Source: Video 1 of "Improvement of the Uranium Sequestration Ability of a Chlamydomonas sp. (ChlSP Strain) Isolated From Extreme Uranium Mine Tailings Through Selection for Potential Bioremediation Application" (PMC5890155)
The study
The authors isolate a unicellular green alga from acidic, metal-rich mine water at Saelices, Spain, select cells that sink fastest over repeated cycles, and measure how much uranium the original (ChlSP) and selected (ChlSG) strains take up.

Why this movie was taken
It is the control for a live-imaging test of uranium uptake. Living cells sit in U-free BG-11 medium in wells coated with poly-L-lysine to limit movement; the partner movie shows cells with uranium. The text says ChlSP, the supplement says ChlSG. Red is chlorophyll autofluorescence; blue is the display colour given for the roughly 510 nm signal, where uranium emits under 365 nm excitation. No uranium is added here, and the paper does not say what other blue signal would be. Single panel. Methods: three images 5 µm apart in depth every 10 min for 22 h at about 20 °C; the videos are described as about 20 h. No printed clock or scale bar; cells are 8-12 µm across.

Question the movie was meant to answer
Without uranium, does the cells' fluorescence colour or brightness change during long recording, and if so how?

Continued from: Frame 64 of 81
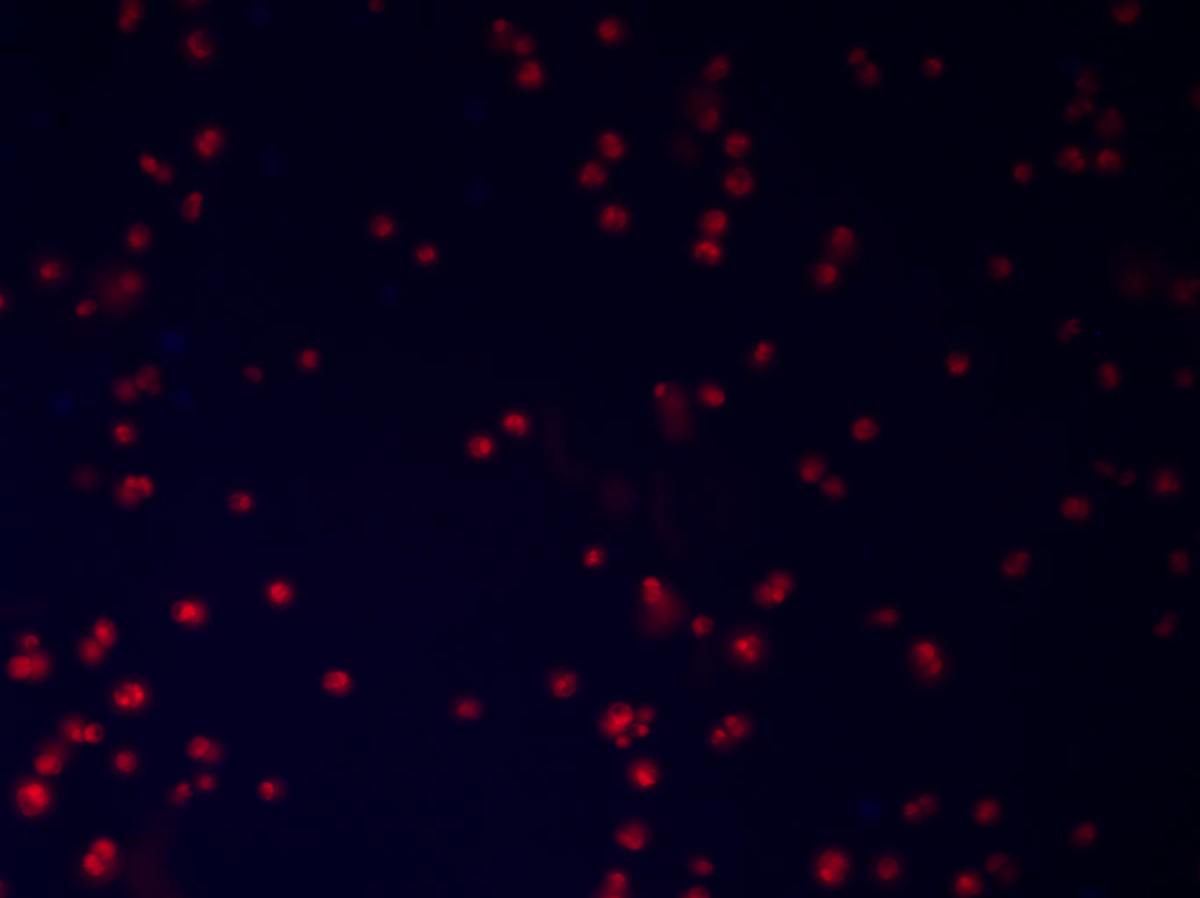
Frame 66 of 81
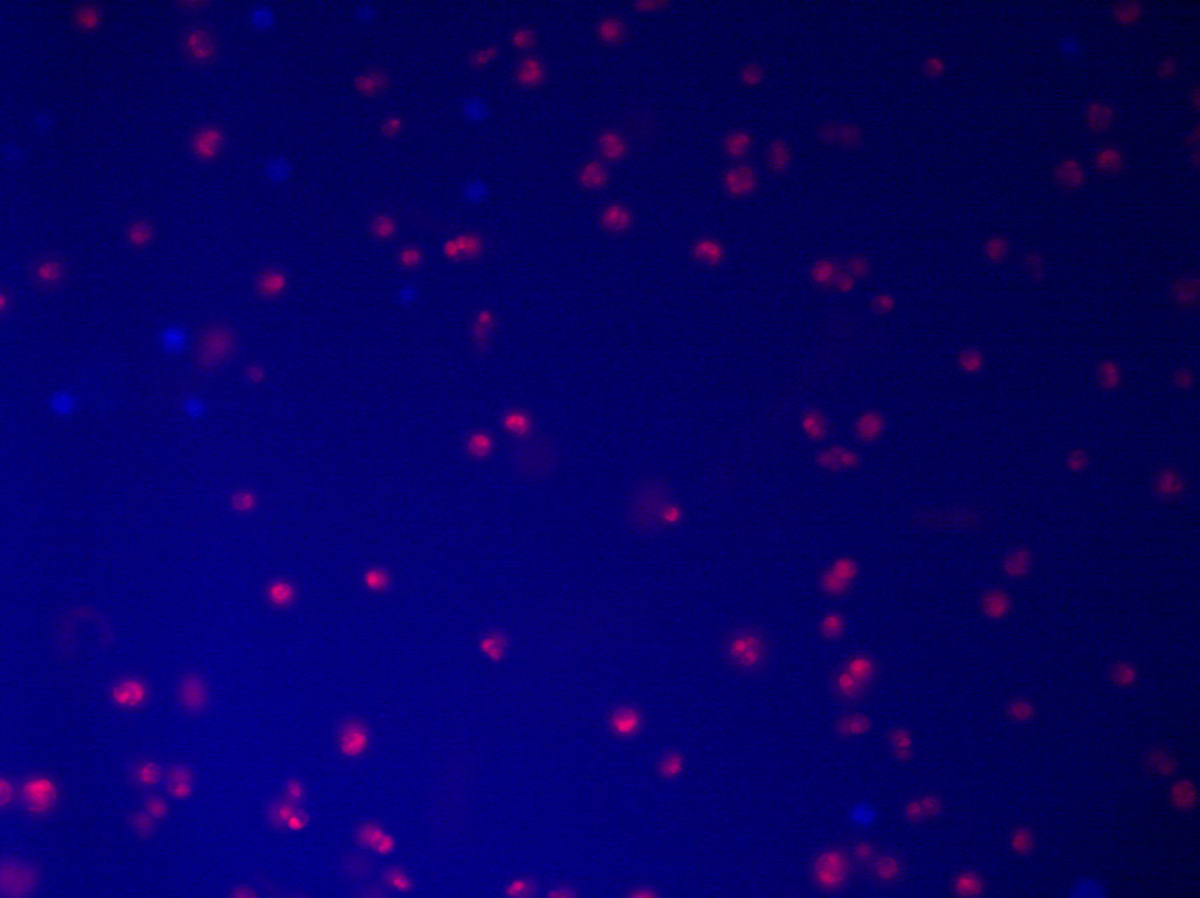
The algae's 510 nm signal recovers in a single step, in medium and chlorophyll-free bodies together. Most of those bodies reappear at or very near their faint earlier positions, with only small shifts. As in the first episode, the low signal spans one real time point shown twice, so two reversible losses now argue for an intermittent imaging change rather than a cycle in cell physiology. The settled cells look pinker with the restored haze, but none shows a distinct 510 nm gain.

The bright cell just below centre now sits alone. Its small companions have gone, which weakens the idea that they were daughters and favours visiting swimmers or merged depths. The long-standing doublet at right has left its place, and a similar doublet now sits about three diameters away, so the pair probably detached and moved as one, though it could be a different pair. The lower-left crowd has partly dispersed, while cells now line up right of centre. A faint horseshoe of chlorophyll at lower left probably records one cell swimming in a tight curve during exposure. Other anchored cells keep their places and chlorophyll.

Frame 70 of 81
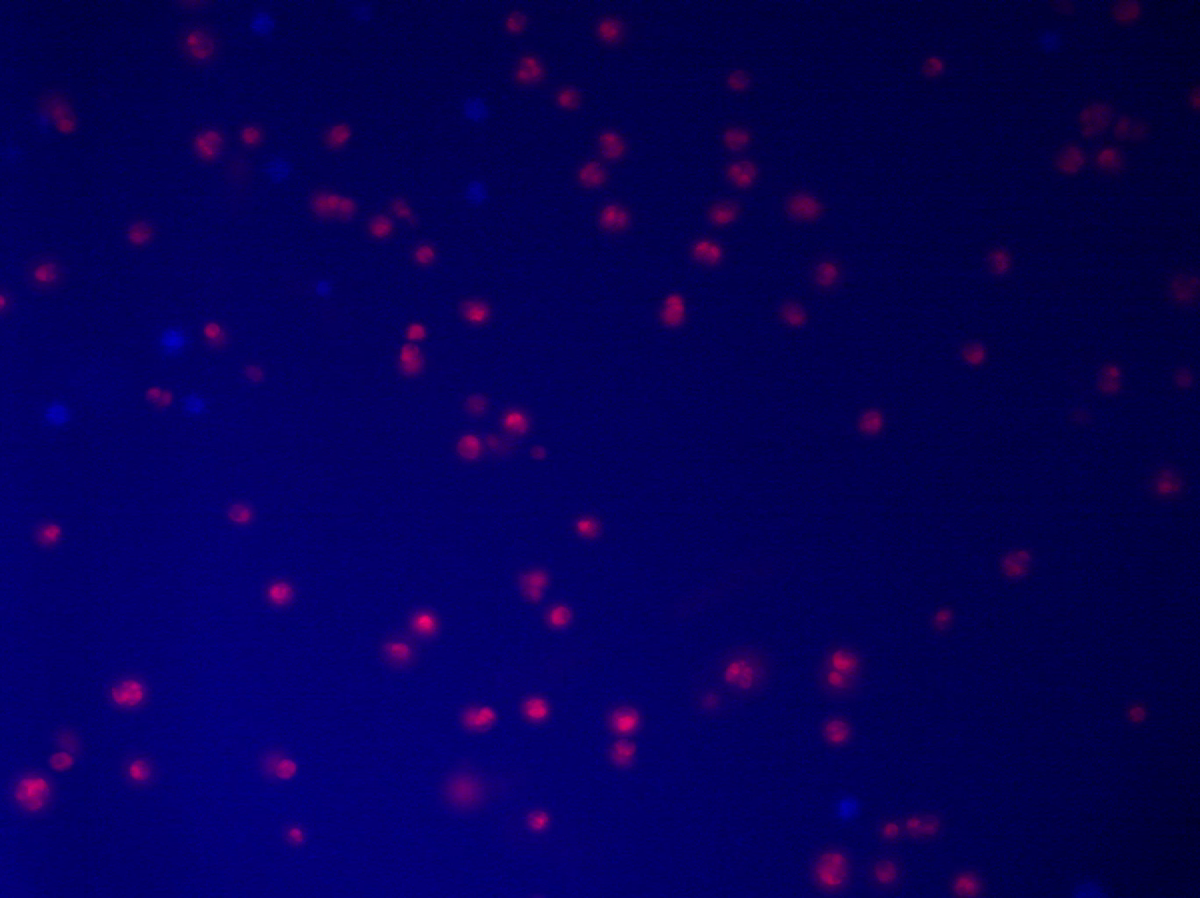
The motile algae gather and scatter again, while anchored cells hold their places. By frame 68 about eight pigmented bodies form a column left of centre, and a larger loose crowd forms right of and below the centre. By the current frame both have largely dispersed, leaving isolated cells and small groups. This turnover again favours swimmers meeting, or repeated recording across merged depths. The anchored cell just below centre is alone through 68, then has one neighbour, probably an arrival, though a daughter cannot be excluded.

The large anchored cell at lower left changes inside: its chloroplast is a bright cap in 68 but a mosaic of several lobes by the current frame, within much the same outline. Partitioning before multiple fission could produce this; turning or refocusing could too.

One small chlorophyll-free body at upper left lies against a pigmented cell in 68, then appears about three diameters away, while most other 510 nm bodies shift by a diameter or less. That fits one body being pushed or carried by a motile cell better than bulk flow. Settled cells keep their chlorophyll without a distinct 510 nm gain; the haze dims modestly, within its earlier range.

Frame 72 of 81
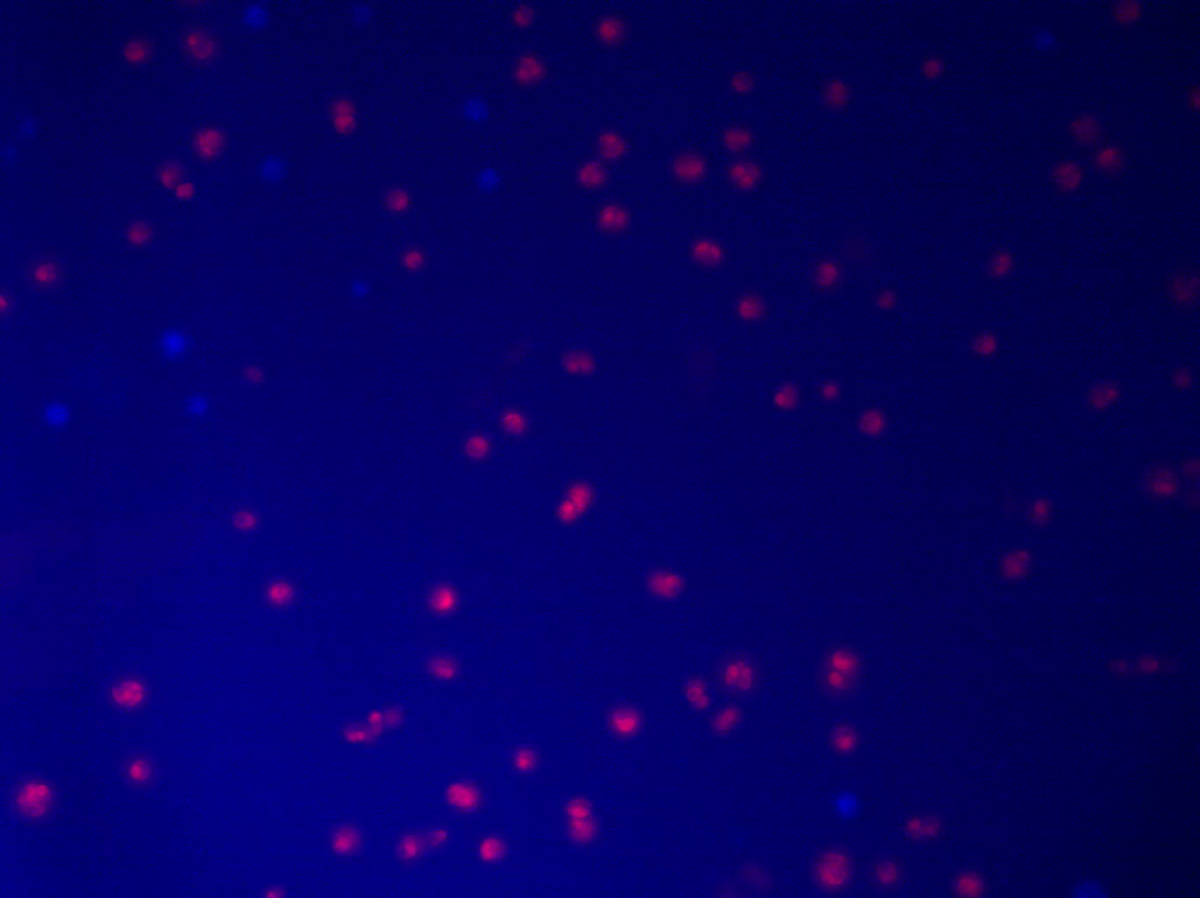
The motile algae reshuffle again in one time step, though traffic is lighter than at mid-recording: about half of the cells now keep their place, against roughly a third then. The anchored cell just below centre has lost the neighbour it had gained, so that neighbour was probably a visitor, not a daughter. Two pigmented bodies now flank another settled cell to its right, and a chain of small bodies forms at lower left where no parent was seen, fitting arrivals or one moving cell recorded across merged depths. Faint chlorophyll smears near the centre fit swimming. The large lower-left cell stays in place with its chloroplast still in several lobes, so that change was not a passing view.

At far upper left, the pigmented cell overlapping a 510 nm body has left, and the body remains close by without chlorophyll, supporting contact, not gained emission. Other pigmented cells also leave the neighbourhood of 510 nm bodies at left, which stay nearly in place. One small 510 nm body at upper left moves over a diameter, probably jostled.

Anchored cells keep their chlorophyll without a distinct 510 nm gain; the haze recovers by about a tenth.

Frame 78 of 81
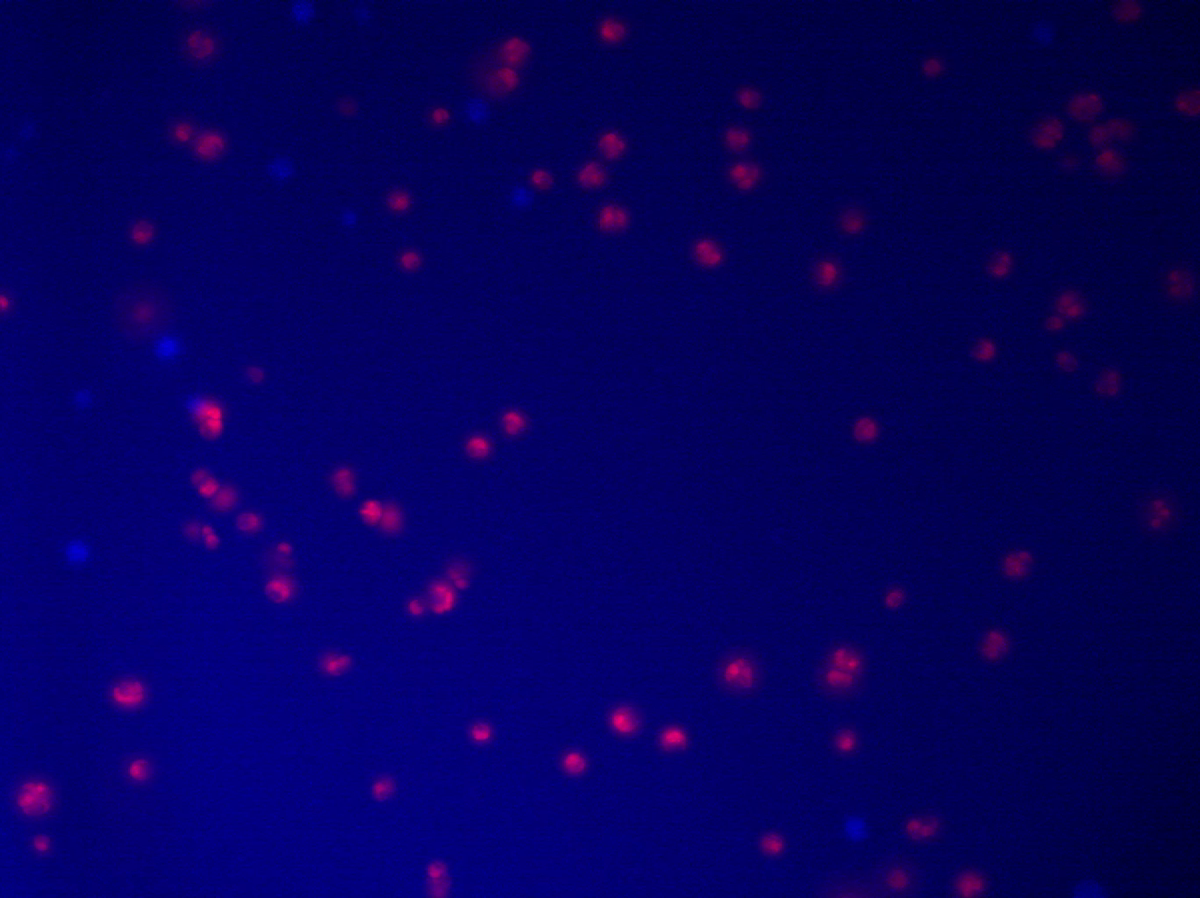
The motile algae keep reshuffling at each time point; the unchanged images between them are repeats, not rests. By the current frame, a crowd of small pigmented bodies fills formerly clear space at left, and several flank a settled cell left of centre. No single parent can be traced for these, so visiting cells or repeated recording across merged depths still seem likelier than division.

The settled doublet at lower right is a better candidate for division. Between frames 72 and 76 its two bodies become three or four lobes and its outline grows by about a quarter, while it stays in place. Two daughters cleaving again inside the mother wall would look like this; turning or a change of focus is less likely but possible.

Motile cells probably also drag chlorophyll-free bodies. A small one is overlapped by a pigmented clump in frames 74-75, then lies free and displaced. At left, a bright 510 nm body appears to jump five to six diameters, while a fainter emitter, perhaps a blurred neighbour refocused, lies near its old site.

The large pigmented cell at the bottom disappears by 76 without a 510 nm body replacing it, so it probably left. Other settled cells keep their chlorophyll without a distinct 510 nm gain.

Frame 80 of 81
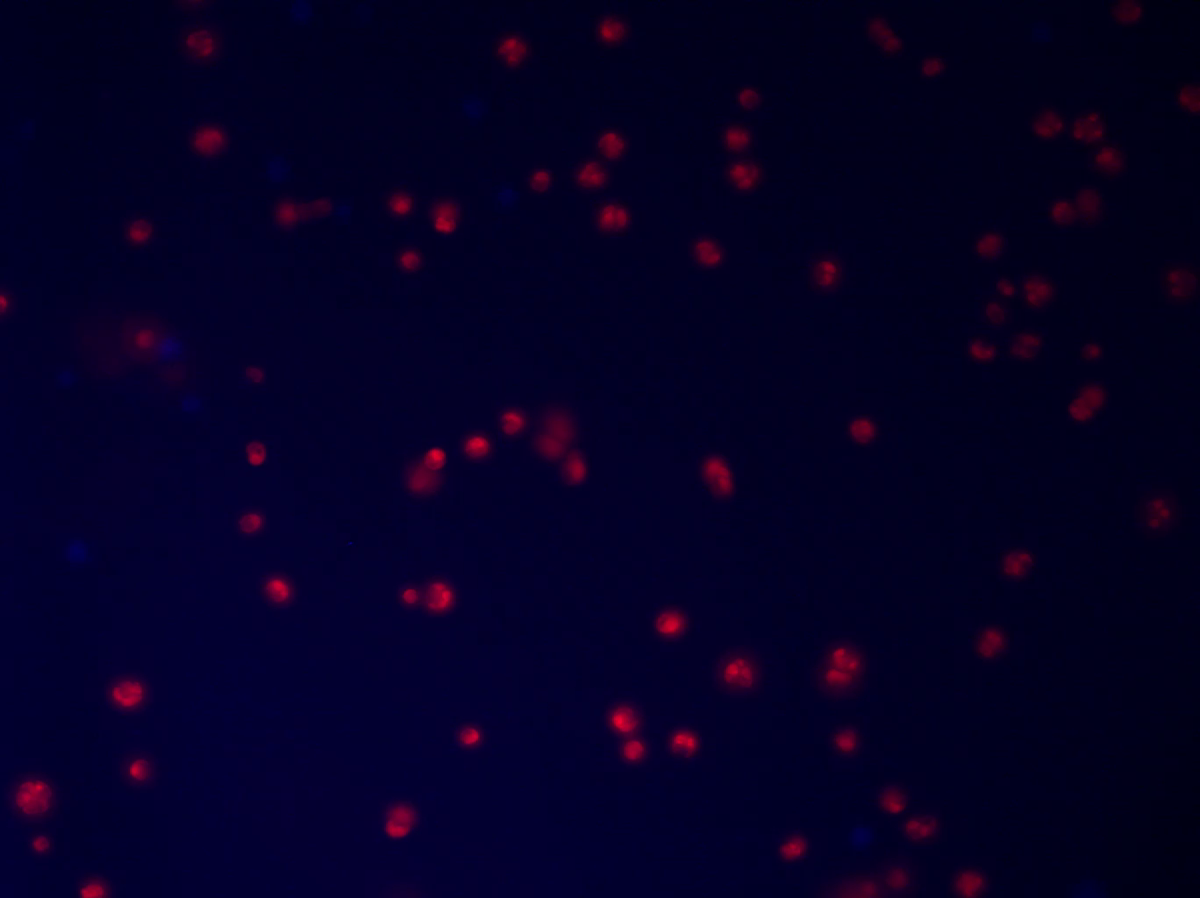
The algae end this interval with their chlorophyll intact, while the 510 nm signal collapses for a third time in medium and chlorophyll-free bodies together. Several of those bodies remain faintly where they were, so an intermittent change in that channel is again likelier than a loss of emitter. The cells look less pink mainly because the haze is gone, and weak 510 nm emission cannot be judged here.

Motile cells reshuffle again. The crowd of small bodies at left largely disperses, and the settled cell left of centre keeps only one small neighbour, favouring visitors or merged depths over daughters. A new loose group gathers at right. At left, a pigmented cell leaves a 510 nm body that persists without chlorophyll, again supporting overlap. The settled doublet at lower right stays lobed without separating.

Over the recording, anchored cells show no sustained chlorophyll loss or distinct 510 nm gain, although the unstable channel could hide a small one.

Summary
After frame 1 each image is shown twice, so the file holds 41 time points. If they span about 20 h they lie about 30 min apart; the stated 10 min interval would give under 7 h. Times below assume 20 h.

These algae divide into attached cells, which poly-L-lysine probably holds, and motile cells that flagella probably carry between depths and across the well. Motility rises during the recording: about four in five cells keep their place between time points until 4 h (frame 16), about half by 5.5 h (frame 22), roughly a third to a half from 6 to 17 h, then about half again near the end. One chlorophyll smear fits swimming already in frame 2; smears become frequent from 5 h (frame 20). Pigmented bodies rise from about 48 to 137 at 15.5 h (frame 62), then fall to about 87. Arrivals, division, or moving cells recorded twice in merged depths could contribute. Clusters mostly dispersed, but a few settled cells probably divided in place. Chlorophyll-free bodies, probably dead or bleached cells, emitted near 510 nm from the start, and motile cells probably pushed some of them.

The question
Without uranium, no lasting change was found in the cells that could be followed. In about nine anchored cells, final chlorophyll brightness was a median 0.98 of the initial value, and 510 nm signal above the surrounding haze stayed near zero (about 1-3 grey levels, against 40-110 for most chlorophyll-free bodies). In the uranium movie, measured the same way, chlorophyll fell to a median 0.69, while cell 510 nm signal rose only slightly. About ten 510 nm bodies were present in frame 1; the few later ones probably moved into view, and pigmented cells touching them left without gaining signal. The 510 nm channel collapsed in medium and bodies together at frames 50-51, 64-65 and 80-81 without a matching chlorophyll loss, so the cells' less pink look there is an imaging or display effect. Display scaling and compression limit these values, and most motile cells cannot be followed.

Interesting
1. *510 nm emission without uranium.* Chlorophyll-free bodies could be mistaken for uranium-loaded cells. In cyanobacteria, non-viable cells lose chlorophyll fluorescence and show green autofluorescence [PMC3247844]. I am confident of the signal, not its source. Emission spectra, a viability dye and uranium mass spectrometry of sorted bodies would test this.

2. *Probable division in settled cells.* A cell near the bottom edge changes from round to two-lobed over frames 4-14; the large lower-left cell becomes a mosaic of lobes from frame 70; the lower-right doublet gains lobes and grows by about a quarter between 72 and 76. *C. reinhardtii* makes 2^n daughters within a common mother wall [PMC10977881]. Turning or focus could mimic this, and no hatching was seen. Confidence is moderate. Confocal imaging with DNA and wall stains would distinguish these.

3. *Motility without uranium.* In the uranium movie about 98% of cells keep their place at each step, against about half here. Uranium could suppress flagellar motility, or the two wells could differ in attachment, culture age or light. The difference is clear; its cause is not. Replicate wells with dose series and flagellar imaging would test it.

